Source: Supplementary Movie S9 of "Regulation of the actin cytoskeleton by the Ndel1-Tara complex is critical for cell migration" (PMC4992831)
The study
The authors use cultured human SH-SY5Y neuroblastoma cells to ask whether Ndel1, a coiled-coil protein studied mostly for its role with microtubules, and Tara (TRIOBP-1), an F-actin-binding protein, take part in cell movement and actin organisation. They overexpress or knock down each protein and film the cell edge.

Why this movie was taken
It is the add-back condition in a set of live recordings (control, overexpression, knockdown, add-back). The cells carry an shRNA against Ndel1 plus Ndel1-resi, an Ndel1 construct that the shRNA does not target. F-actin is reported by RFP-UtrCH, the actin-binding domain of utrophin fused to RFP, shown here in greyscale in a single panel. Spinning-disc confocal, one frame every 10 s for 20 min (121 frames). No clock, label or scale bar is visible in the frames seen. In the still-image analysis, the authors defined filopodia as thin (<1 µm wide) UtrCH-positive protrusions extending at least 0.75 µm from the leading edge.

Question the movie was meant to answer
How do F-actin and filopodia at the cell edge behave over time in cells with Ndel1 knocked down and resistant Ndel1 added back, including how long individual filopodia last?

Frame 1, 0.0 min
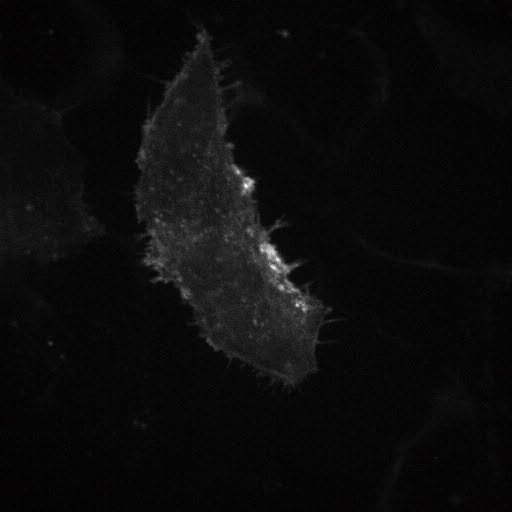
This SH-SY5Y neuroblastoma cell maintains a thin actin cortex under its membrane and pushes out filopodia, slender protrusions that, in other cells, are built by formins or Ena/VASP elongating filaments at the tip while fascin bundles them. A filopodium lasts as long as tip assembly and bundling outpace retrograde flow and disassembly, so its lifetime reads out that balance. RFP-UtrCH binds filamentous actin, so brightness mainly reports F-actin density, plus cell thickness and expression level. Endogenous Ndel1 is targeted by shRNA and replaced by the resistant construct; the recording asks how the edge behaves with Ndel1 restored, possibly acting with Tara.

At the start the cell is elongated and curved, with short filopodia around much of its margin and no broad, smooth lamellipodium. F-actin is unevenly distributed: its densest clusters line the concave flank, with longer, sometimes forked filopodia beside them, while the opposite flank carries a ragged, moderately enriched patch of short spikes. The dense clusters could be ruffles or folded cortex, and one frame cannot separate these. Small puncta dot the cell body, perhaps endocytic or adhesive actin, and thick stress fibres are not evident. Neighbours are much dimmer, probably expressing less probe. Protrusion, retraction and lifetime cannot yet be judged.

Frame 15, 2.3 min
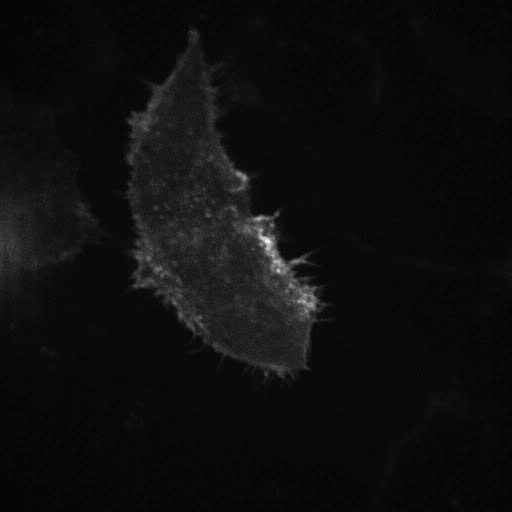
The cell is remodelling its cortical actin locally while keeping its overall polarity: the concave flank remains the F-actin-rich side, so assembly there is probably sustained, perhaps by Arp2/3-driven ruffling with filopodia emerging from the same network. At its upper end, the main cluster pushes out a blunt, spike-tipped corner where a forked filopodium had shortened. The smaller cluster above thins and then becomes a curved F-actin rim, consistent with a ruffle folding over or early macropinocytic cup formation, though uptake is not shown. Dense actin and short spikes also spread toward the lower corner.

Filopodial lifetimes already look uneven. A group midway along the concave flank persists at roughly the same site throughout and lengthens into a splayed pair, although individual shafts may have been exchanged. On the opposite flank, spikes splay and shorten within a minute or less as the actin patch broadens. The small whole-cell shift is shared by neighbours, so it is mostly drift rather than migration.

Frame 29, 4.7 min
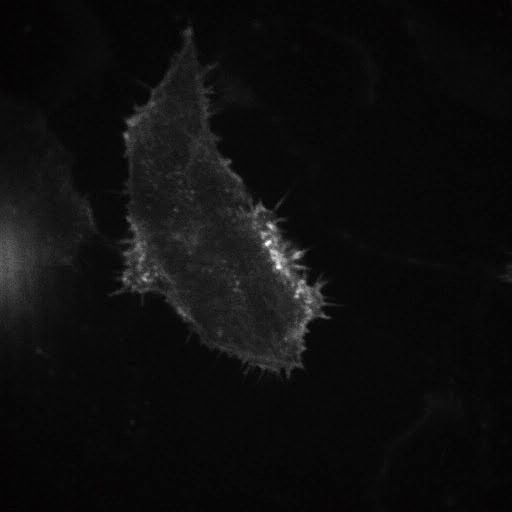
The cell is concentrating its dynamic actin at two opposing sites while the cortex between them quietens. Above the main cluster on the concave flank, the curved F-actin rim stretches and hooks again until about 4.0 min, then fades by 4.5 min, leaving a thin, straighter edge. No ring-shaped vesicle moves inward, so a collapsing ruffle now fits better than a completed macropinocytic cup.

On the opposite flank, the diffuse patch gathers into a punctate lobe with radiating filopodia, while actin thins along the margin below it. Local Arp2/3 nucleation may be feeding both dense zones.

Filopodial turnover remains uneven. At the shoulder, the lower end of the main cluster, a short spike lengthens between about 2.7 and 3.0 min and keeps the same site and direction in every frame to 4.7 min, so one shaft has probably lasted about two minutes. At the cluster's upper end an oblique filopodium persists similarly. The splayed mid-flank pair lasts until about 4.0 min, then gives way to shorter spikes on an actin-rich bulge, through retraction, base advance or both. By 4.7 min, the formerly smooth edge near the lower corner also bears spikes.

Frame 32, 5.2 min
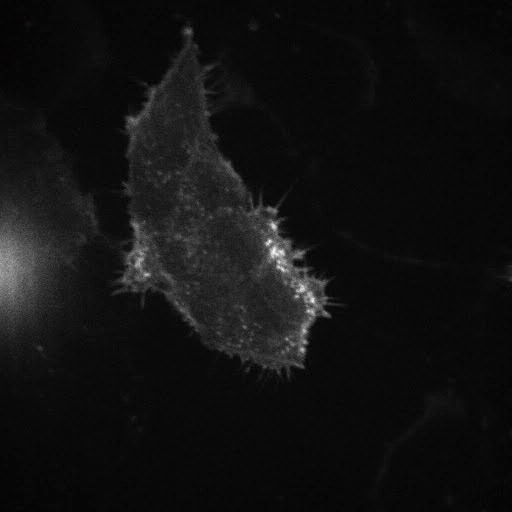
The cell keeps both actin-rich zones active but redistributes F-actin within them over half a minute. On the flank opposite the concave side, the lobe's densest actin shifts from its outer, lower margin toward its base, forming a compact cluster by 5.0 min. Retrograde flow, a folding ruffle or local turnover could all do this. Filopodia pointing outward and downward stay at the lobe throughout, so these shafts probably outlast the rearrangement of the network at their roots.

At the upper end of the concave-flank cluster, the edge bulges slightly and two upright filopodia become clear beside an existing long one, which lengthens, suggesting that tip assembly there exceeds retraction. The shoulder spike is still present, extending its possible lifetime to nearly three minutes, while the margin between shoulder and lower corner loses spikes and smooths. Puncta across the cell body also become more visible, but the neighbour's blur changes too, so a small focus shift may contribute.

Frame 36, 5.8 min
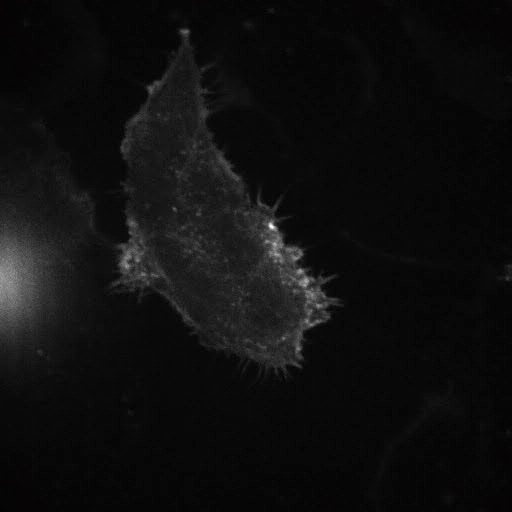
The cell is spreading its dense F-actin zones while their edges keep protruding. On the concave flank, the compact band breaks up into a broader, punctate meshwork, but its mean signal relative to the cell body stays almost unchanged, so actin is redistributed rather than lost. The shoulder swells outward until it overhangs the lower corner. Local disassembly combined with new branched assembly farther out, or a ruffle unfolding, would fit. One focus at the band's upper end brightens from 5.5 min, and the spiky mid-flank bulge rounds into a small lobe.

Filopodia turn over beside these networks. At the upper end, the upright and oblique shafts persist, though the oblique one shortens, and a sideward filopodium becomes clear by 5.7 min. A shoulder spike remains, raising its possible lifetime to about 3.5 min. On the opposite lobe, F-actin leaves the basal cluster but builds up along the outer, upper margin, peaking near 5.7 min, so assembly moves within the lobe rather than declining. The downward spike shortens while outward spikes stay.

A fine, radiating actin patch appears mid-body at 5.5 min, then looks more punctate; a focus shift could contribute.

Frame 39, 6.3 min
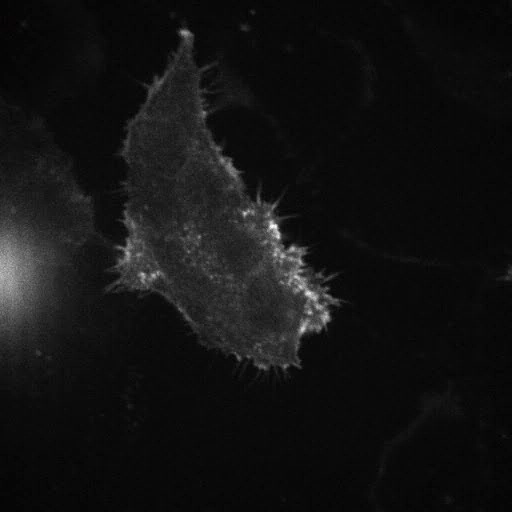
The cell keeps its concave-flank actin dense while shifting it toward the shoulder and the quiet upper cortex. The shoulder rounds into a lobe by 6.0 min, then dense actin gathers across it and at its base by 6.3 min, a rise of only about a tenth relative to the cell body, consistent with renewed branched assembly or a ruffle folding back. At the band's upper end, the bright focus elongates along the margin and a second one forms just inside it. Farther up, where the edge had been smooth, the cortex thickens from 6.2 min and bears short spikes, suggesting that the quiet stretch is reactivating.

On the opposite lobe, foci gather at the lower base while the outer mass thins, and outward filopodia remain, supporting shafts that outlast network turnover at their roots. The upright, oblique and sideward filopodia on the concave flank also persist, giving the first two possible lifetimes above one minute. A pointed spike is still at the shoulder after about four minutes, although it has thickened and can be followed as one slender shaft only until about 5.3 min. Each frame is displayed relative to its own brightest point, so the overall brightening after 5.8 min is not F-actin assembly.

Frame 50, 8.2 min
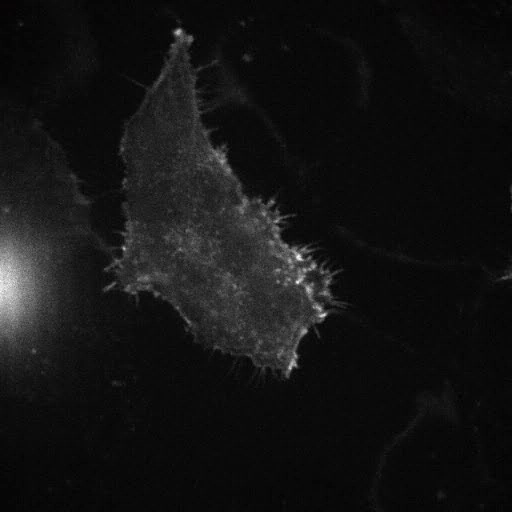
The cell is dismantling its dense F-actin clusters while keeping filopodia at their margins: relative to the cell body, the concave-flank band, the shoulder and the opposite lobe each lose about a fifth to a quarter of their mean signal. On the opposite lobe, the basal cluster condenses into a compact focus by 7.0 min, then fades and disperses by 8.2 min. Just above it, a hooked F-actin rim appears near 7.0 min, probably a small ruffle folding. A spike pointing outward and downward stays at the lobe throughout, extending evidence that some filopodia outlast the network at their roots.

On the concave flank, the upper band dims and its upright filopodia give way to shorter spikes, while a sideward one remains near the same site, possibly for over two minutes. The shoulder loses its overhang but still bristles with filopodia. F-actin builds up at the lower corner, most clearly by 7.8 min, so assembly may be shifting there. The formerly quiet upper cortex stays thick and bears spikes, supporting reactivation, and near the apex a thin filopodium lengthens.

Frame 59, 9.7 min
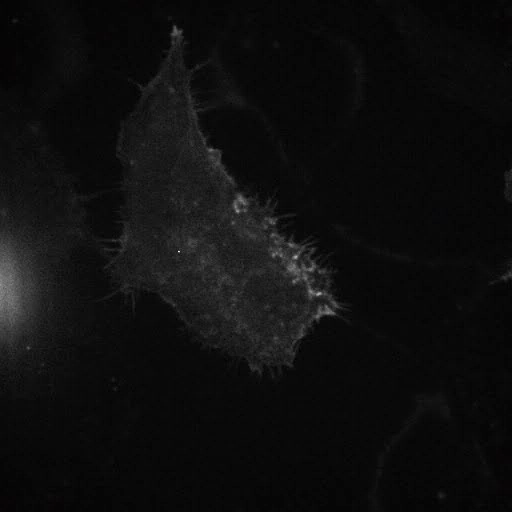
The cell is converting some of its dense cortical actin into filopodia while rearranging the rest. On the lobe opposite the concave flank, the basal patch loosens and F-actin gathers into a short band along the lobe's upper margin by 8.7-9.0 min. From 9.2 min roughly parallel filopodia lengthen there as the band thins, consistent with filaments from a branched network being elongated and bundled. They last at least half a minute; downward spikes also lengthen, and a long, curved one is evident by 9.7 min.

On the concave flank, an F-actin ring surrounds a dark centre at the shoulder at 9.0-9.2 min, then breaks up by 9.3 min; another small ring is clear mid-flank by 9.7 min. These could be macropinocytic cups or folding ruffles, but uptake is not shown. The lower-corner build-up fades by 9.0 min, so that shift was transient.

A thin strand bridging toward the neighbour becomes clearer from 9.0 min; its owner is uncertain. The whole field dims at 9.7 min, so general fading is not F-actin loss.

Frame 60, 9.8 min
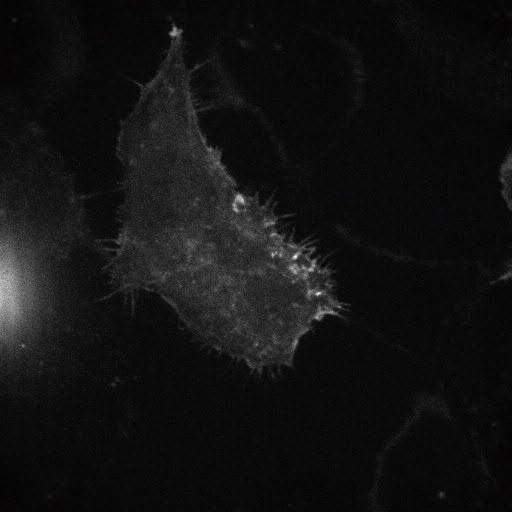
The cell keeps its filopodia over these 10 s, as expected if bundled shafts turn over more slowly than the network at their roots. On the lobe opposite the concave flank, the parallel pair stays at the same sites, giving possible lifetimes of over half a minute. The downward spike and the long, curved filopodium also remain. Fine F-actin lines now show inside the lobe, one along the base of the pair and another leading inward from the curved filopodium's base. These may be filopodial roots or cortical bundles anchoring the shafts.

On the concave flank, the mid-flank ring persists as a compact hook around a dark centre, still without evident uptake. The main band looks more punctate, while the shoulder tip bears several splayed filopodia.

The 9.7 min dimming was a display effect, because one saturated speck had compressed that frame's contrast. The regained brightness is therefore not F-actin assembly, and some of the fine lines may have been present but hidden.

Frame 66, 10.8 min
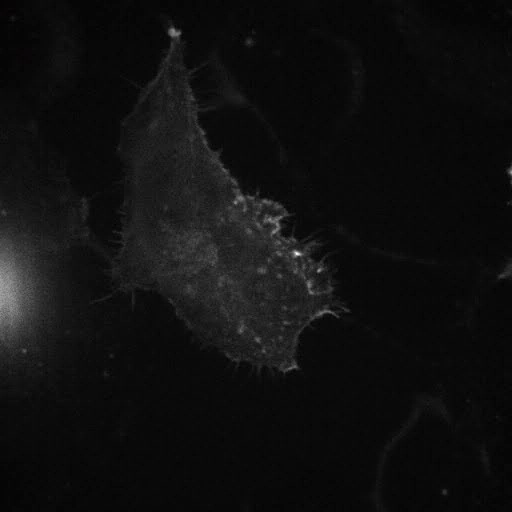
The cell is turning a spiky stretch of its concave flank into a broader ruffling lobe. The mid-flank F-actin ring weakens, is still recognisable at 10.3 min, then opens and disperses by 10.7 min without a visible inward-moving vesicle, so a ruffle unfolding now fits better than completed uptake. Just below it, F-actin gathers into a scalloped rim from 10.5 min as the margin bulges outward and its spikes become less distinct, perhaps because branched assembly fills the membrane between filopodia. One dense focus in the main band persists throughout while its surroundings become patchier.

Between shoulder and lower corner, the edge becomes a smoother, deeper arc and the corner sharpens to an actin-rich point, consistent with cortical tension between two anchored sites, though adhesions and myosin are unlabelled.

On the opposite lobe, the parallel filopodia shorten but two or three remain at the same sites at 10.8 min, a possible lifetime of about 1.6 min. The downward spike and the long, curved filopodium also remain, the latter for over a minute. The cortex along this flank keeps losing its bright rim while its filopodia stay visible; a rising focal plane could cause this as well as actin loss.

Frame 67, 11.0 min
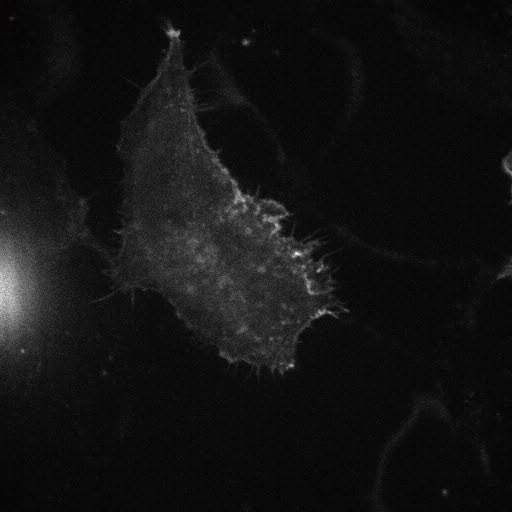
The cell keeps its long filopodia over these 10 s while rearranging shorter protrusions and the network at their roots. On the lobe opposite the concave flank, the long, curved filopodium and the downward spike hold their sites, giving the curved one a possible lifetime of about 1.5 min. Just above it, the parallel filopodia that had lasted since about 9.2 min reduce to one compact stub. They are weaker even relative to the cell body, so retraction or merging is likelier than a display change, though a focus change is not excluded.

On the concave flank, the mid-flank ruffling lobe keeps its scalloped F-actin rim, which now curves more clearly around a dark centre, probably a ruffle re-curling rather than uptake. Splayed filopodia persist at the shoulder. The lower corner's drawn-out tip shortens to a compact focus while the arc beside it remains, so that point may be a small fold or protrusion rather than a firm anchor. Fine spikes become visible at the apex, though this frame's brighter display could have revealed them.

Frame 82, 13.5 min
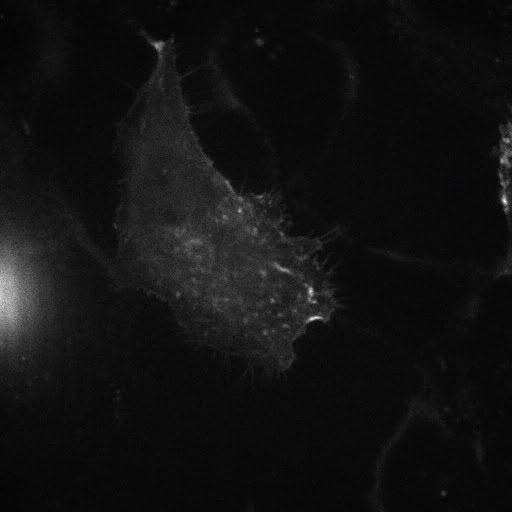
The cell is replacing its ruffled clusters on the concave flank with thinner, curved F-actin structures, while the shoulder remains its main filopodial site: between about 11.3 and 12.2 min it carries a fan of long, curved filopodia. The mid-flank rim is lost by about 12.3 min, leaving fine spikes and no clear sign of uptake. Behind the shoulder, the dense patch thins into a short line at 12.3 min and a longer, curved one by 13.5 min, set back from the margin. This could be an actin arc, formed as retrograde flow and myosin compact the network, or a collapsed ruffle. A bright crescent also lines the deepening bay below, consistent with contractile cortex, though myosin is unlabelled.

From 12.7 min a longer, forked filopodium extends from the shoulder toward the bridging strand. On the opposite lobe, the long, curved filopodium can be followed until about 12.7 min, a lifetime near three minutes, before it shortens and the margin smooths. The nucleus, with dark nucleoli, becomes discernible by 13.5 min, so the focal plane now cuts higher through the cell and flank spikes near the substrate may be missed. A neighbour's ruffling edge advances until 13.0 min, then pulls back, so such fluctuation is not unique to this cell.

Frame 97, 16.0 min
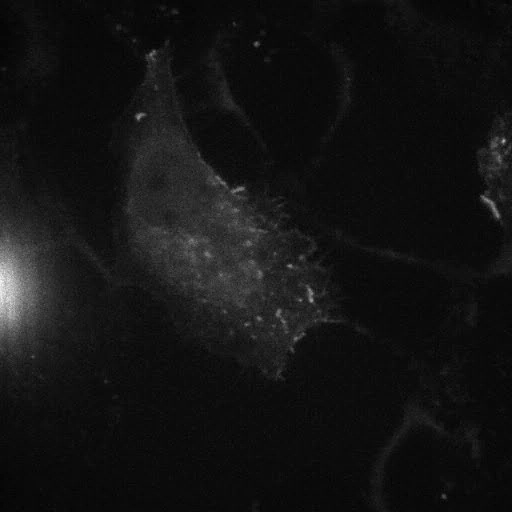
The cell is breaking its curved F-actin structures into scattered foci while keeping the shoulder as its filopodial site. The line behind the shoulder shrinks to one focus by 14.0 min and is lost by 14.3 min without clear inward travel, so a collapsing ruffle now fits better than an actin arc. The bay's crescent fades equally fast, which weakens the idea of a stable contractile cable. Mid-flank, an F-actin ring around a dark centre forms by 14.7 min and breaks into bright bars by 15.3 min, another brief ruffle or cup without visible uptake. From 15.2 min, puncta and short bars appear across the shoulder and lower concave flank, perhaps small dorsal ruffles or endocytic actin.

Individual filopodia outlast these structures. The forked one reaching the bridging strand is recognisable until about 15.2 min, a possible lifetime near 2.5 min, and becomes unclear by 16.0 min. At the shoulder's lower tip, a thin process becomes clear at 15.2 min and later appears continuous with a faint strand as the bay deepens again, perhaps through contact and tension.

The apex retracts, shortening the cell. Spikes on the opposite flank fade as that margin blurs and the nucleus sharpens, so the changed focal plane may explain their loss.

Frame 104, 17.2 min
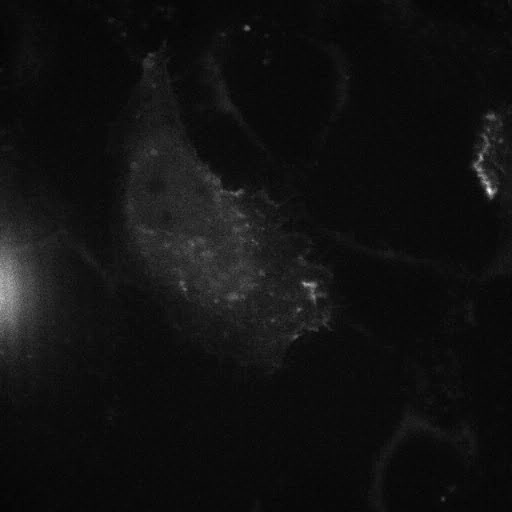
The cell is growing a new F-actin fold within its shoulder while losing the longer process at the shoulder's lower tip. A short bar behind the margin dims at 16.2 min, recovers, then curves and thickens into a branched structure by 17.2 min. A dorsal ruffle fed by local branched assembly would fit, although this is a guess and neighbouring foci could also have joined. In contrast, a bright pair of foci near the bay at 16.2-16.3 min disperses by 16.8 min.

The tip process is extended at 16.2 min, angles away from the faint strand by 16.7 min and is only a stub by 17.2 min, a possible lifetime near two minutes. The bay becomes shallower and more jagged as it shortens. Tension release could explain both, but firm contact with the strand now seems less certain.

The neighbour's edge also builds a dense F-actin band by 16.7 min, which loops and becomes jagged by 17.2 min, consistent with ruffling. Because this band becomes the brightest object in the field, the target cell is displayed dimmer, so the fading of its fine flank spikes does not show retraction.

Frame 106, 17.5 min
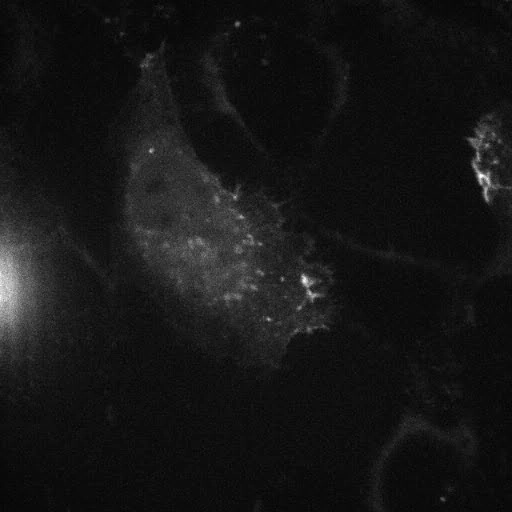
The cell keeps feeding the F-actin fold in its shoulder while the thinner actin at its margins reorganises within 10-20 s. The fold stays at the same site; its upper end condenses by 17.5 min, and a lower limb extends toward the bay. This supports sustained local assembly in a dorsal ruffle, although inward folding could also concentrate existing filaments.

Midway along the concave flank, a short marginal bar stretches into a thin line at 17.3 min, then gives way to a small forked group of spikes by 17.5 min. A filopodium lying along the edge could have swung upright, or a ruffle rim could have collapsed onto its bundled filaments. The bay's upper rim flattens and bears several short spikes, but the lost tip process has not regrown.

The neighbour's dense band opens into a spiky, looped meshwork, continuing its ruffling. Foci across the target cell look brighter mainly because the whole frame is displayed brighter, so they are not evidence of assembly.

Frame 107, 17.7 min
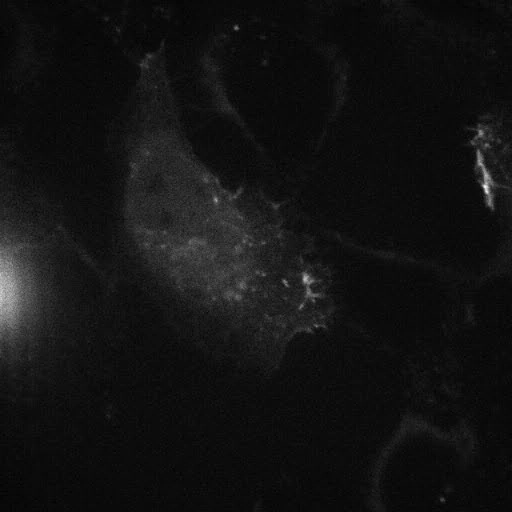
The cell holds its shoulder fold in place over these 10 s while the small F-actin foci around it turn over, so the fold is more stable than most of the puncta. Its bright upper end stays put, side branches toward the margin become more distinct, and the limb toward the bay now looks continuous. Ongoing branched assembly or tightening of the folded membrane could each produce this. Just behind it, a round focus becomes a short bar, while one nearer the bay and an isolated one over the upper body fade. Such brief foci could be endocytic actin. The slight dimming of the whole cell is a display effect and does not explain foci that fade relative to their surroundings.

The mid-flank forked spikes remain but splay into a wider, fainter V, and a second small fork sharpens just below. The bay keeps its short spikes.

The neighbour's looped meshwork becomes a straight, dense band below a spiky tuft, consistent with a ruffle closing or turning edge-on; a newly built bundle seems less likely in 10 s.

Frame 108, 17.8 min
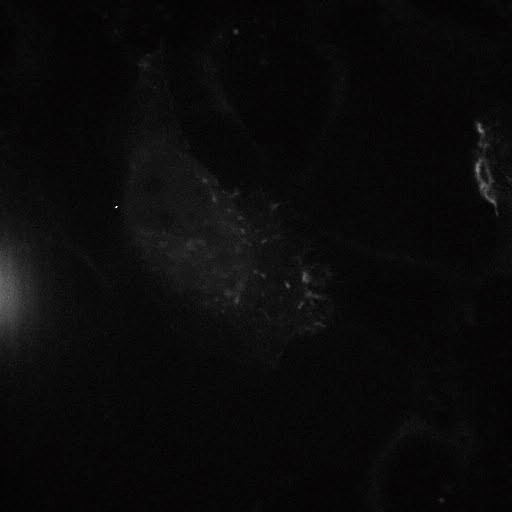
The cell keeps its shoulder fold in place: the dense upper end and a branch toward the margin hold their sites. The lower limb appears as a separate short bar, but this frame is displayed at very low contrast because of one saturated speck, so a faint connection could be hidden and the gap is not evidence that the fold has split. Two small bars behind the fold persist, suggesting that some of these foci last longer than 10 s. On the mid-flank, the V is barely resolved and the second fork looks like a single slanted spike, but small spikes remain visible relative to the cell body, so the general dimming shows neither F-actin loss nor filopodial retraction.

The ruffling neighbour's straight band opens into a narrow F-actin loop around a dark centre, with a fine tail below. This supports the earlier reading of a ruffle seen edge-on over a newly built bundle; a forming macropinocytic cup is possible, but no uptake is visible.

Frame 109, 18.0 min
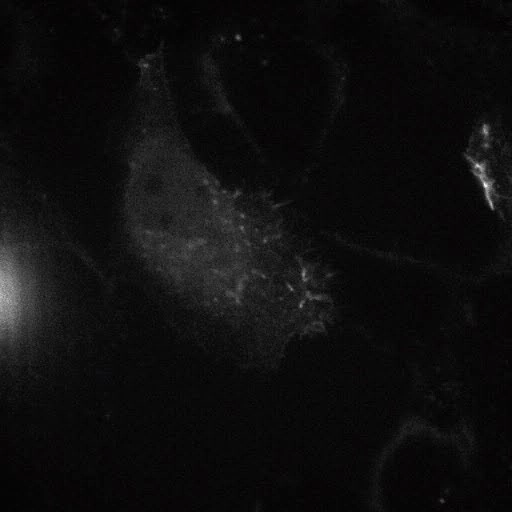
The cell keeps its shoulder fold at the same site while thinning its dense upper end, so the F-actin there is rearranging even as the fold persists. The upper focus narrows into a short line with fine spikes, while the lower bar meets the branch pointing toward the margin, forming a Y. The apparent gap at 17.8 min lay in a low-contrast frame, so one continuous fold and neighbouring folds that touch both remain possible. The two bars behind them remain, giving possible lifetimes of at least 20 s.

Midway along the concave flank, the slanted spike now reaches farther outward as a straight filopodium. Tip elongation is possible, but normal display contrast has returned, so a faint distal shaft may simply be visible again. The same recovery confirms that the 17.8 min dimming was not F-actin loss.

The ruffling neighbour's loop closes into a dense band below a spiky tuft, as at 17.7 min, further supporting a ruffle opening and closing rather than completed macropinocytosis.

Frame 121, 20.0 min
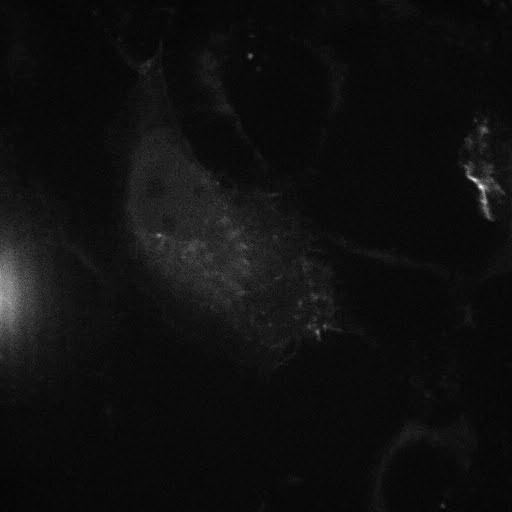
The cell dismantles its shoulder fold and shifts F-actin to the shoulder's lower tip, where filopodial growth resumes. The Y-shaped fold is still branched at 18.3 min, breaks into foci by 19.0 min and does not reform, giving it a lifetime of two to three minutes from its first bar, as expected of a ruffle losing assembly. At the lower tip, an outward process lengthens by 19.3 min and remains at 20.0 min, possibly lasting a minute, so this site can regrow a filopodium after losing one.

At 19.7 min a thin F-actin rim lines the smooth bay, joining a dense bar at the tip to a focus at the lower corner; by 20.0 min the rim is jagged. Brief tension or a passing fold would fit, but not a stable cable. Beside the nucleus, a focus persists from 19.3 min, perhaps endosomal or Golgi-associated actin. The neighbour's ruffle loops again, then closes.

Across the recording, filopodia last from tens of seconds to about three minutes; whether Ndel1 add-back restores normal lifetimes needs the control and knockdown cells.

